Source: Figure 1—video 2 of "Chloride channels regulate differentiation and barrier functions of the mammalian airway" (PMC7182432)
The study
The authors use single-cell RNA sequencing, staining, live imaging and mouse genetics to ask what the calcium-activated chloride channel Ano1 (Tmem16a) does in the developing mouse airway.

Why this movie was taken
It is part of a test of mucociliary clearance in newborn tracheas. It shows an Ano1-/- trachea (P2 according to the related figure); Figure 1—video 1 is the wild-type counterpart. The trachea was cut open lengthwise and mounted with its luminal side facing the coverglass, in medium at 37°C containing 0.4 µm fluorescent beads. The white dots are beads, used as tracers of the flow made by ciliated cells; the cells and cilia are not labelled. Single panel, Leica SP8 confocal, 10x objective, 1 frame per second for 300 s, played at 30 frames per second. No clock or scale bar is printed. The related figure uses X for medial-lateral and Y for anterior-posterior; which end of the trachea is at the top is not marked in the frames.

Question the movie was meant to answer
Do the beads move over the mutant tracheal surface, and if so in which direction, how fast and how uniformly?

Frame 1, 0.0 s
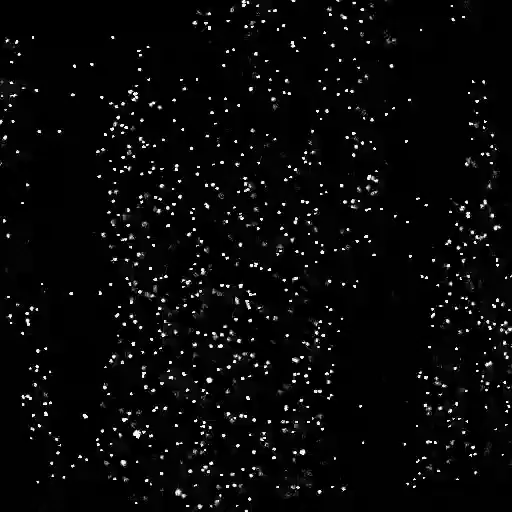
The system is the inner lining of a newborn mouse trachea that lacks the chloride channel Ano1. In a normal airway, multiciliated cells beat together in a thin watery layer and sweep mucus, made by secretory cells and glands, toward the larynx. This needs enough ciliated cells, beating aligned along the airway axis, and mucus hydrated enough to move. Ano1 passes chloride out of epithelial cells when calcium rises, and water follows, so its loss could dry or thicken the surface layer. It could also alter how the epithelium develops. Because the opened trachea is bathed in medium, some of the missing liquid is replaced here, so any transport defect would probably reflect ciliated cells or adherent mucus more than simple dryness.

At the start, beads lie in the fluid over the epithelium in a broad central band and narrower side bands, separated by nearly empty lengthwise lanes. These lanes may be where the curved tissue leaves the focal plane, or where few beads reach; the unlabelled cells cannot settle this. A few beads sit in clumps, possibly caught in mucus or simply aggregated. One frame cannot show whether the cilia are driving flow; that depends on whether beads now travel together or stay put.

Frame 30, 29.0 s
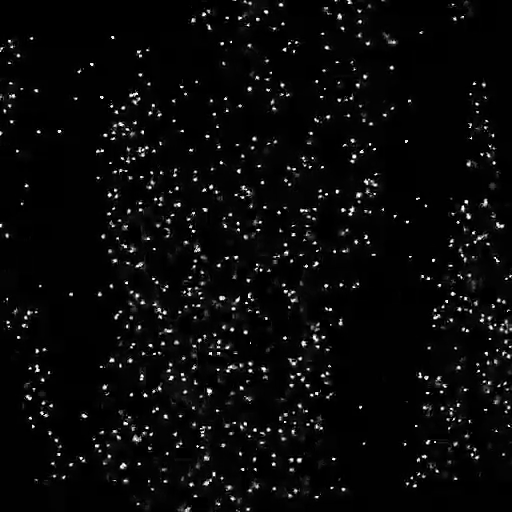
The mutant epithelium is carrying its surface load slowly, and mostly in one direction. Inside the central band about two-thirds of the beads creep more than 0.5% of the field along the tracheal axis in 29 s and none goes back that far; the average is about 1% and the fastest cover about 3%. Close neighbours differ widely, roughly one in seven hardly moves, and beads at the band's margin and in parts of the lanes stay put, which rules out stage drift. Near the end the creep is leaving, beads drift mainly sideways and a few slip the opposite way. In the wild-type trachea filmed the same way, beads average about 1.7% over the same half-minute and the fastest approach 10%, so the mutant is slower but not motionless by comparison.

If the field is about 1 mm wide, moving and stationary beads alike jitter roughly ten times less than free 0.4 µm beads in water should. Wild-type beads are just as quiet, so a viscous layer, probably mucus, or contact with cells may hold them in both genotypes. Weak beating, too few ciliated cells or adherent mucus would fit the slow pace, and slow bulk flow remains possible. Whether the drift is laryngeal cannot be told.

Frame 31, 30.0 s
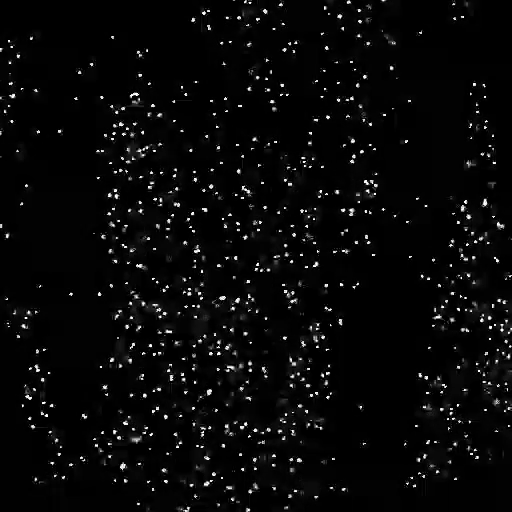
The mutant epithelium advances its load only minutely in this second. Each bead stays within about its own width, but the central-band beads together shift on average by about 0.04% of the field in the creep direction, while the larger side band shows no net shift. The creep is therefore steady enough to register in a single second once many beads are averaged. Excised mouse trachea elsewhere carries particles at roughly 40 µm/s (PMC2654158, PMC8008965), which would move whole neighbourhoods several bead widths. The newborn wild-type trachea filmed the same way, however, also shifts its beads by less than a bead width per second, so small one-second steps are not in themselves a sign of the mutation.

A free 0.4 µm bead would diffuse only about 2 µm in this time, so the stillness here does not by itself prove tethering. Some faint spots change between frames, mostly through compression, but nearly every bead can be followed from second to second, which makes a hidden fast stream unlikely. Whether cilia beat weakly, are too sparse or work against adherent mucus remains open.

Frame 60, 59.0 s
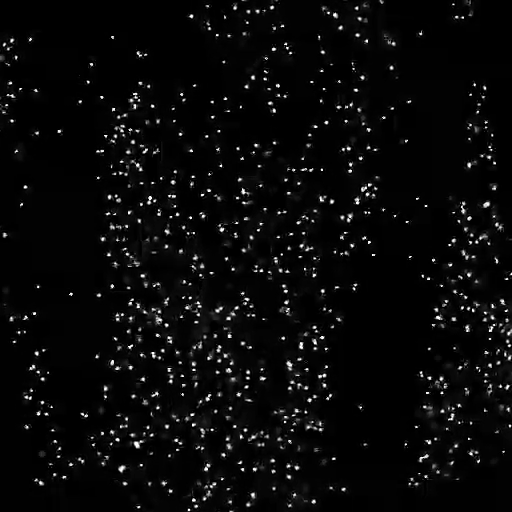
The mutant epithelium is still transporting its surface load slowly and unevenly, with no sign of speeding up. In the central band, most beads creep along the tracheal axis toward the same end, by about 1% of the field on average in 29 s. A clump near the middle covers roughly 2% and the fastest beads just over 3%, in small steps rather than jumps. Reference beads in the sparse lanes and much of the side bands barely shift, so stage drift cannot explain the movement.

If the field is about 1 mm wide, that is typically 0.3–0.4 µm/s and at most a little over 1 µm/s. Diffusion alone could carry a free bead about as far, but it would scatter neighbours in all directions; here their shared direction implies slow flow or moving mucus. The fixed beads are probably tethered. Some cilia may therefore still push with a common polarity but weakly, sparsely, or against sticky mucus. Passive drift of medium would look similar, and beating itself is not visible.

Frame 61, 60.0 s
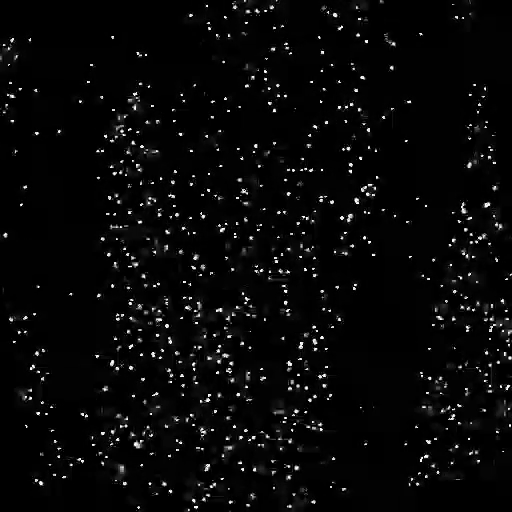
The mutant epithelium makes no surge over this second, only its usual tiny advance. Individual beads in the central band and the sparse lanes keep their places to within about a bead width, yet the central-band beads averaged together shift by about 0.03% of the field in the creep direction. That equals the mean pace of the preceding half-minute, a few tenths of a micrometre per second. It makes it unlikely that the creep comes from brief, strong bursts of ciliary pushing, at least in this interval.

The faint smears and dimmed spots in the central band look like compression and do not line up into a travelling stream, so they should not be read as fast beads. A weak, continuous drive fits better than intermittent clearance: cilia that are feeble, sparse or poorly coupled to the load, perhaps because mucus holds the beads, or slow flow of the medium. One second cannot separate these causes.

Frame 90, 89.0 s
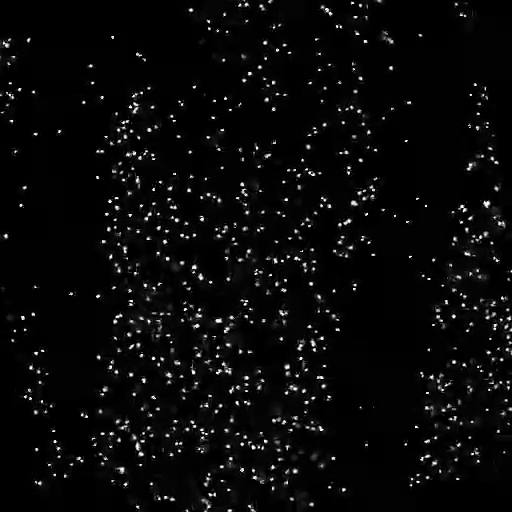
The mutant epithelium keeps up its one-way creep in the central band but loses part of it early in this half-minute. From about 60 s the average pace there falls by roughly a fifth. In a zone a quarter of the way from the end the creep is leaving, beads that had been creeping too come almost to a stop, and beads nearer that end now drift the opposite way. One side band stops its slow axial drift at the same time, and the other turns weakly backward. A change shared across separate parts of the tissue, while beads in the sparse lanes stay fixed, is best read as a small passive shift of the medium or the tissue ending, not as cilia slowing everywhere at once.

The creep that remains, about 0.9% of the field on average, is probably driven by something else. A bright pair again advances about 2% in small, even steps, and individual beads tend to keep their own pace from one half-minute to the next, as expected of beads riding at a set height or held in moving mucus rather than diffusing freely. Weak ciliary drive and slow bulk flow both remain possible, because neither mucus nor beating cilia are visible.

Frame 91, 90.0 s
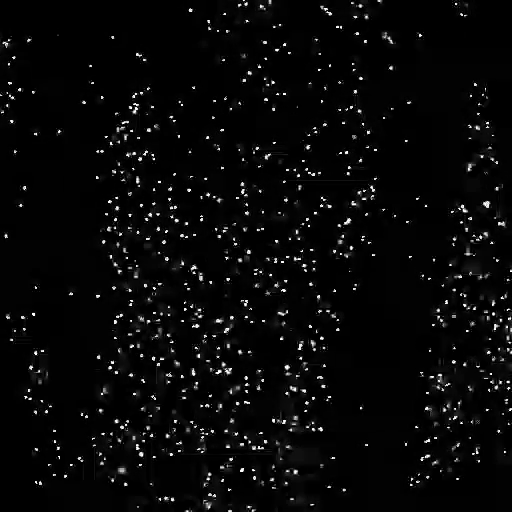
The mutant epithelium again moves its load only slightly in one second. Single beads in the central band, the side bands and the sparse lanes keep their places to within about a bead width, but averaged together the central-band beads advance by about 0.04% of the field in the usual direction. This is the third such one-second interval without a surge, which fits slow, continuous creep better than frequent bursts, although three brief samples could miss rare ones.

Cilia in excised mouse trachea beat about 9 times per second before stimulation (PMC2654158), so normally beating cilia would have completed many strokes here. If these cilia are beating, each stroke adds well under 0.1 µm of net transport to the beads, perhaps because ciliated cells are sparse, their force is weak, or mucus resists it. Immobile cilia with slow flow of medium remain possible, since beating is not visible. Several beads fade or blur in the lower central band, but this looks like compression rather than release or capture of beads.

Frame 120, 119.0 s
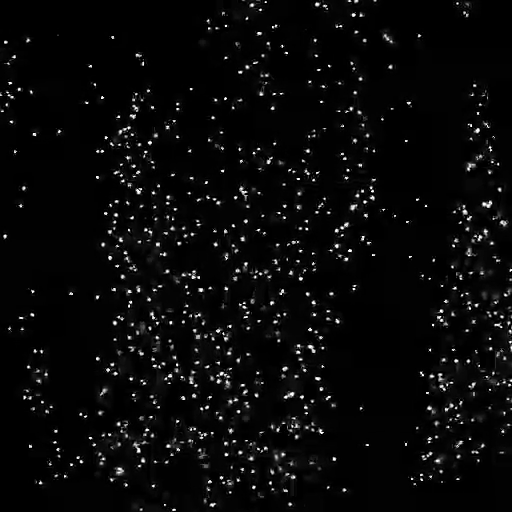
The mutant epithelium continues its slow creep without accelerating. In the central band about six in ten beads move more than 0.5% of the field along the tracheal axis in the usual direction, in small steps and by 0.9% on average, while isolated beads in the sparse lanes and several bright ones in the side bands stay put.

Close neighbours in the central band shift by different amounts and some groups loosen, so the surface load is not moving as one sheet. This would fit mucus anchored in places and dragged in others, or beads riding at different heights above the cells. Near the end the creep is leaving, about a third of the beads drift more than 0.5% the opposite way, some by 2% or more, away from a nearly still zone between the two directions. A similar nearly still stretch lies at the upstream end of the wild-type trachea, so such a zone is not by itself a mutant feature.

After two minutes that end has lost about a quarter of its beads and the core of the still zone has emptied, but nothing has piled up clearly at the far end. Weak or sparse ciliary force remains plausible, as does slow drift of medium, which the beads alone cannot exclude.

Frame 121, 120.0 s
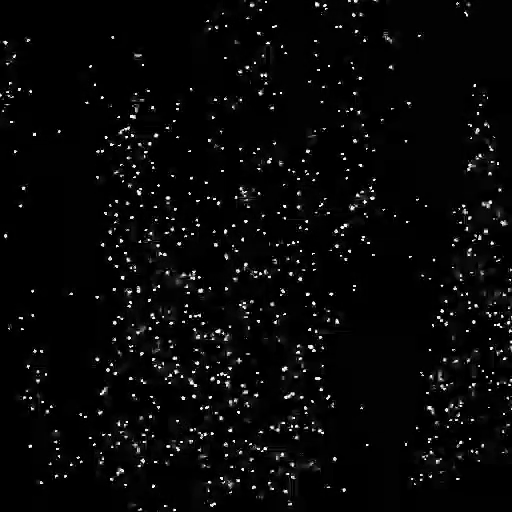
The mutant epithelium again shows only its steady small advance. Beads in the dense lower part of the central band, including tight groups and isolated neighbours, keep their positions individually to within about a bead width, as do those in the sparse lanes and side bands. Averaged, the central band moves about 0.04% of the field in the usual direction. Smudges that appear or fade among the beads are most likely compression or focus changes, not beads being swept away.

This fourth second without a surge fits slow creep better than frequent strong bursts. The opposite drift near one end involves too few beads to be resolved in one second. The surface behaves as if its drive is continuous but weak, whether from cilia that are feeble, sparse or poorly coupled to the load, perhaps through mucus, or from slow flow of medium. Which of these applies, or whether the cilia beat at all, remains unseen.

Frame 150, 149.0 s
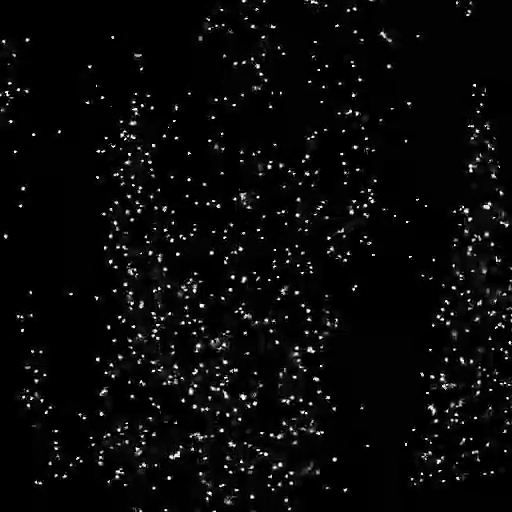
The mutant epithelium reaches the midpoint of the recording still moving its surface load slowly and unevenly. In the central band the average bead creeps about 0.9% of the field along the tracheal axis in the usual direction; several clusters cover 1.5–2% and a few single beads nearly 4%, all in small steps, while isolated beads in the sparse lanes hold their places. The average pace is neither recovering nor running down, unlike what would be expected of medium that simply drains away and stops, so a weak sustained drive is plausible.

Close neighbours still move at different rates: in one loose group, some beads advance about 1.5% while others beside them stay almost fixed. Beads gripped by anchored mucus or cells beside others riding higher in the layer would do this.

At the end the creeping beads are leaving, about a third of the beads shift the opposite way, by up to about 2%. Local patches of ciliary drive, or slow recirculation of medium, would explain two directions better than one uniform current. Sparse or weak cilia and mucus anchoring all remain possible.

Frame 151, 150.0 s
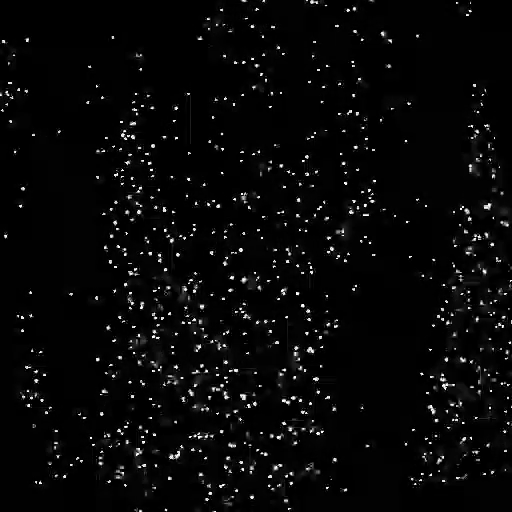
The mutant epithelium again moves its load by only a fraction of a bead width in one second. Single beads across the central band, the side bands and the sparse lanes keep their places, but the central-band average is about 0.04% of the field in the usual direction, and beads near the opposite end average slightly the other way. This fifth sampled second without a surge, halfway through the recording, keeps favouring slow, steady creep over frequent strong pushes.

Several hazy groups in the central band now resolve into separate beads, including a row lying across the tracheal axis, while other patches turn hazy. Mucus is unlikely to compact and relax this fast without moving the beads, so the haze is probably compression or focus.

The long-term fixed beads are still probably tethered. Sparse or weak cilia, immobile cilia with slow flow of medium, or mucus resisting ciliary force remain possible.

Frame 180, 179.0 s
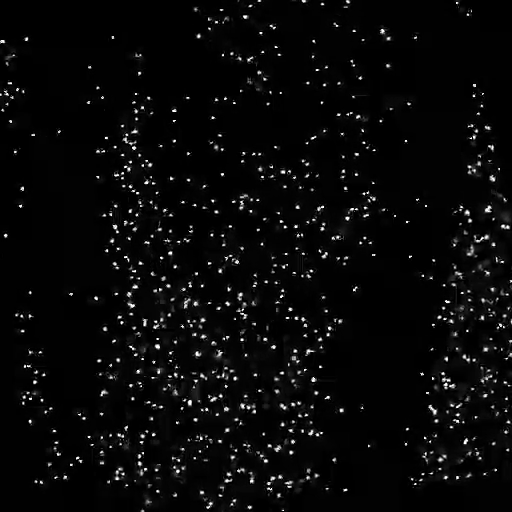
The mutant epithelium extends its slow, uneven creep past the midpoint, still without a phase of rapid clearance. About two-thirds of the central-band beads move more than 0.5% of the field in the usual direction, 1% on average. In the lower part a bright clump advances about 2% in small steps and the fastest single beads reach 4%, while a nearby row moves 0.5% or less and beads in the sparse lanes stay fixed. Beads so close together yet so different in speed probably sit at different heights or have different grips on mucus and cells.

Near the opposite end, a distinctive pair keeps its spacing while shifting the other way by about 0.5%, past a bead that hardly moves, and about a third of the beads there go the same way. Patches of cilia pushing in different directions could cause this divergence, but so could medium slowly squeezed outward as the opened trachea settles, or recirculation. Weak ciliary drive remains possible for the main creep; its common direction shows that the drive is aligned with the airway, not that it is ciliary or aimed at the larynx.

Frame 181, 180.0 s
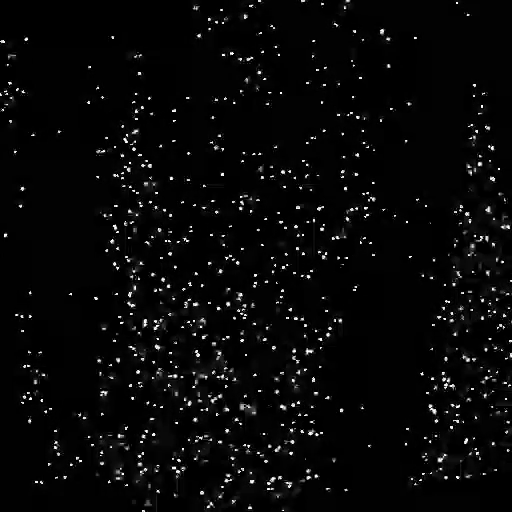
The mutant epithelium again moves its surface load by a tiny, steady amount in one second. Single beads in the central band, the side bands and the sparse lanes keep their places to within about a bead width, while the central-band average is about 0.04% of the field in the usual direction; the beads near the opposite end show no net shift in so short a time. This sixth sampled second without a surge, now past the midpoint, fits steady, very slow creep.

A tight bead group in the lower central band blurs into a hazy patch without moving, most likely through compression or focus, so its change of appearance says nothing about how stiff the mucus is. Ciliary drive that is weak, sparse or resisted by adherent mucus would still fit, as would slow flow of medium over inactive cilia.

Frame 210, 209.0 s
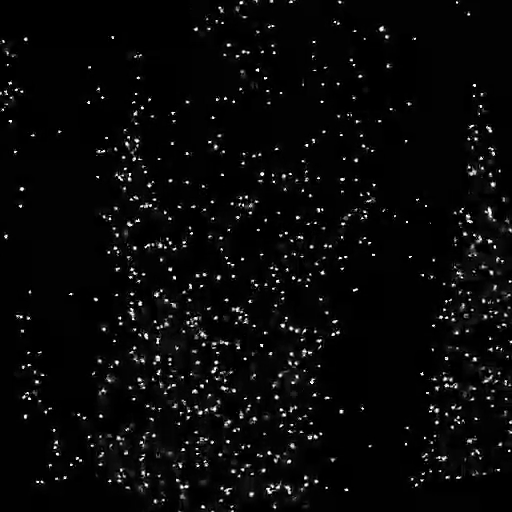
The mutant epithelium keeps its slow creep, with most of the surface load travelling one way and a small part at one end going the other. In the central band about six in ten beads move more than 0.5% of the field in the usual direction, 1% on average, none goes back that far, and a cluster and a neighbouring row of beads advance about 2%. Beads around a quarter of the way from the opposite end barely move, and beyond them a bead group shifts about 1% the other way. Beads in the sparse lanes stay fixed, so this is not stage drift.

Cilia with one shared polarity should sweep both ends toward the larynx, so the opposing drift needs medium squeezed outward or recirculating, or a patch of misaligned cilia. It need not be a mutant trait: in the wild-type recording a few beads in one corner also ran against the main flow at the start, and that flow also begins at a nearly still end. Some beads in one side band creep about 1% in the usual direction too. Neighbours at the central band's margin lag behind, which fits local drag or tethering.

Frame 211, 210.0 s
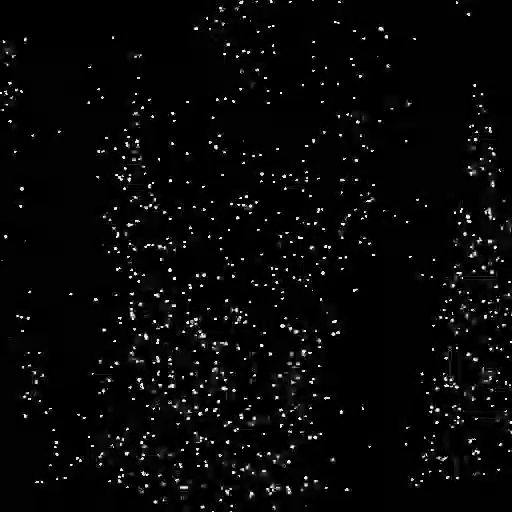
The mutant epithelium again moves its surface load by only a small fraction of a bead width in one second. Single beads keep their places, but averaged over the central band they advance about 0.04% of the field in the usual direction, and the few near the opposite end average about as much the other way. Both drifts seen over the half-minute are therefore present even here, though the second rests on few beads.

This seventh sampled second without a surge fits continuous creep, whether slow fluid movement or weak cilia supply it. The wild-type trachea filmed the same way also averages only about 0.04% in the matching second, so the lack of visible sweeping at this time scale does not set the mutant apart. Several beads in the lower central band and one side band blur or fade, but this is most likely compression, not release from mucus. Whether the cilia are sparse, weak, immobile or working against adherent mucus remains unseen.

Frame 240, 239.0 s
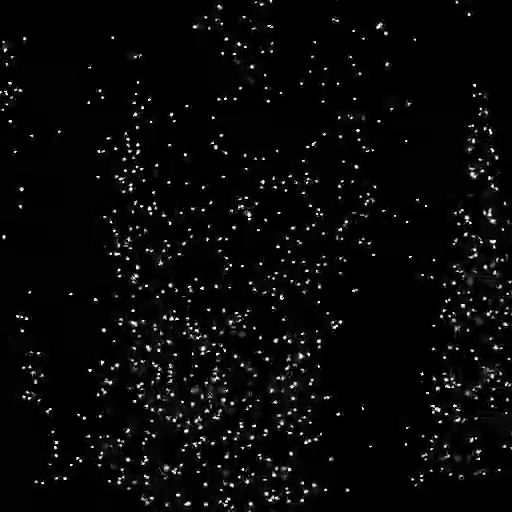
The mutant epithelium keeps transporting its load slowly, with flow in the usual direction beginning at a nearly still zone. Beads bordering the nearly bead-free oval in the central band shift by only about 0.5% of the field or less, while groups farther along creep roughly 1–2%, and the fastest nearly 5%. Beyond the oval, the distinctive pair again keeps its spacing while moving about 0.6% the other way. Beads in the sparse lanes hold their places, which rules out stage drift.

The creep builds up over the first quarter of the band beyond the oval and then levels off near 1%, with ups and downs, rather than growing all the way to the far end. Medium draining outward, or an evenly stretched mucus layer, should give a steadier gradient; a drive spread along the whole band, such as weak cilia, would give a plateau. The wild-type flow also starts from a nearly still end, so the still zone does not count against ciliary transport. Slow bulk flow is not excluded, and hidden beating, ciliated-cell number and mucus adhesion are still untested. The tight bead groups loosen unevenly as they creep, as expected when neighbours travel at different speeds.

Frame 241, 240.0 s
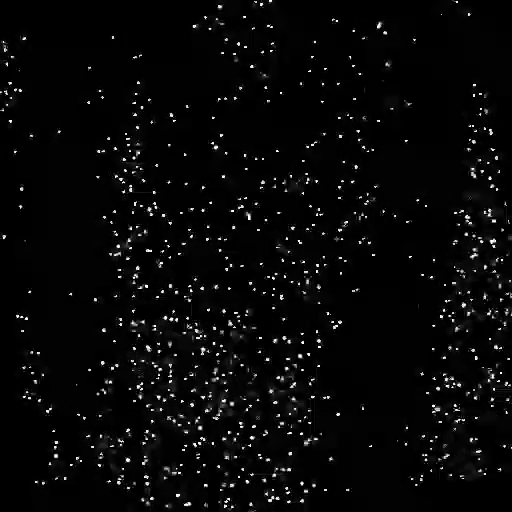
The mutant epithelium again shows only its slow continuous transport. Single beads, from the still zone beside the bead-free oval to the dense lower central band and the side bands, keep their places to within about a bead width, while the central-band average is about 0.04% of the field in the usual direction. Some beads and groups dim or blur without moving, most likely through compression.

This eighth sampled second without a surge, with nearly all beads traceable from second to second, leaves little room for a fast stream at the level of these beads. Slow sweeping remains possible: the wild-type trachea averages about the same in the matching second.

The fixed beads in the sparse lanes rule out stage drift, but they rule out tissue movement only if they sit on the tissue. If they are stuck to the coverglass, slow settling or relaxation of the opened trachea could also contribute to the creep. Ciliary beating and mucus adhesion remain unseen.

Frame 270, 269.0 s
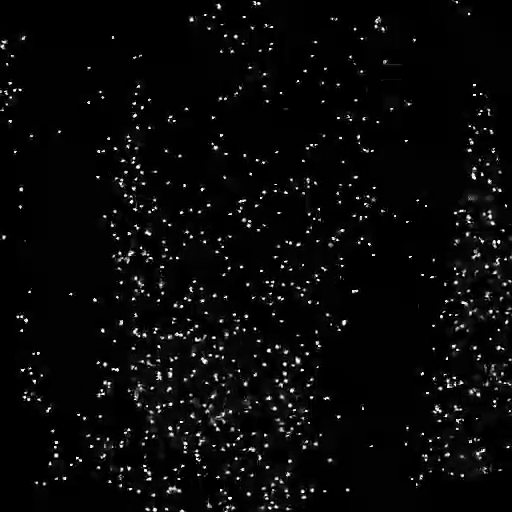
The mutant epithelium carries its slow creep almost to the end of the recording without a surge. The central band averages about 0.9% of the field in the usual direction; in its lower part a row across the tracheal axis and a bright bead beyond it advance roughly 1.5–2%, and the fastest beads reach 4%, all in small steps. At the opposite end, the distinctive pair moves about 1% the other way past a bead that hardly moves, and a close couple bordering the bead-free oval does not move.

Both couples keep their spacing, whereas free beads this small should wander more than 10 µm apart in 29 s. They are probably held in mucus or on tissue that itself moves, though simple aggregation would also keep them together. Wild-type beads jitter just as little, so such holding is not evidence for abnormally sticky mutant mucus. The central creep has kept nearly the same mean pace since the first minute, which favours a sustained weak drive, such as cilia, over settling or drainage that should die away; steady bulk flow is not excluded.

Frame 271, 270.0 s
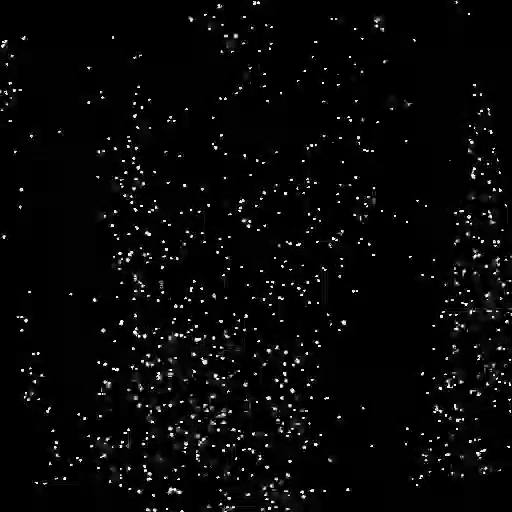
The mutant epithelium again moves its load by only a small fraction of a bead width in one second. Single beads in the dense lower central band, the side bands and the sparse lanes keep their places, including the row across the tracheal axis and the bright bead beyond it, while the central-band average is about 0.03% of the field in the usual direction. Some beads between them blur, fade or sharpen without moving, most likely through compression, so this is not capture or release by mucus.

This ninth sampled second without a surge agrees with the half-minute displacements: the load moves by slow, continuous creep. The wild-type trachea now averages the same 0.03% in the matching second, so at this late time the mean pace alone no longer separates the two recordings. One second is too short to test whether the creeping beads are held in mucus, carried by medium or moved by settling tissue. The cilia may be sparse, weak, immobile or poorly coupled to an adherent load; bead tracking cannot separate these causes.

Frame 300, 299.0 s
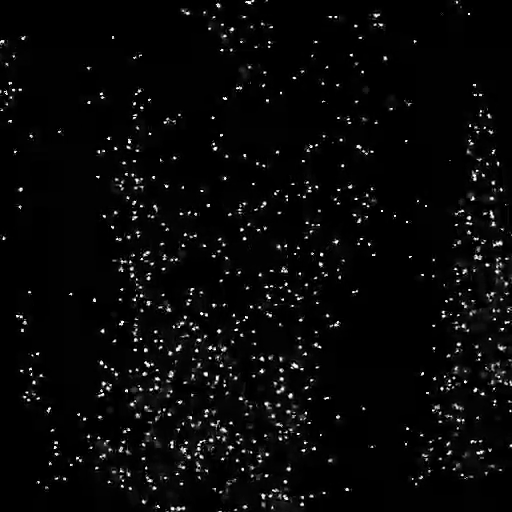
The mutant epithelium ends the recording still transporting its load slowly. The dense part of the central band creeps about 1% of the field on average in the usual direction, beads bordering the bead-free oval stay put, and a few beads near the opposite end shift 1–1.5% the other way past fixed neighbours.

Near the far end a clump advances about 3%, and the fastest single bead in the band covers more than 5%. A row near that clump bends: its bead at the band's margin is fixed, and each one farther in moves more. Such shear fits fluid or soft mucus sliding past an anchored border and argues against tissue settling as a rigid block. A bright bead at the margin also creeps sideways, inward.

If the field is about 1 mm wide, the average is about 0.35 µm/s and the fastest creep nearly 2 µm/s. In the same half-minute the wild-type trachea averages about as much, having slowed by almost half since its start, but its fastest beads still cover about 10%. The mutant therefore lacks the fast stream rather than all transport, and whether its cilia are sparse, weak, immobile or opposed by mucus remains unseen.

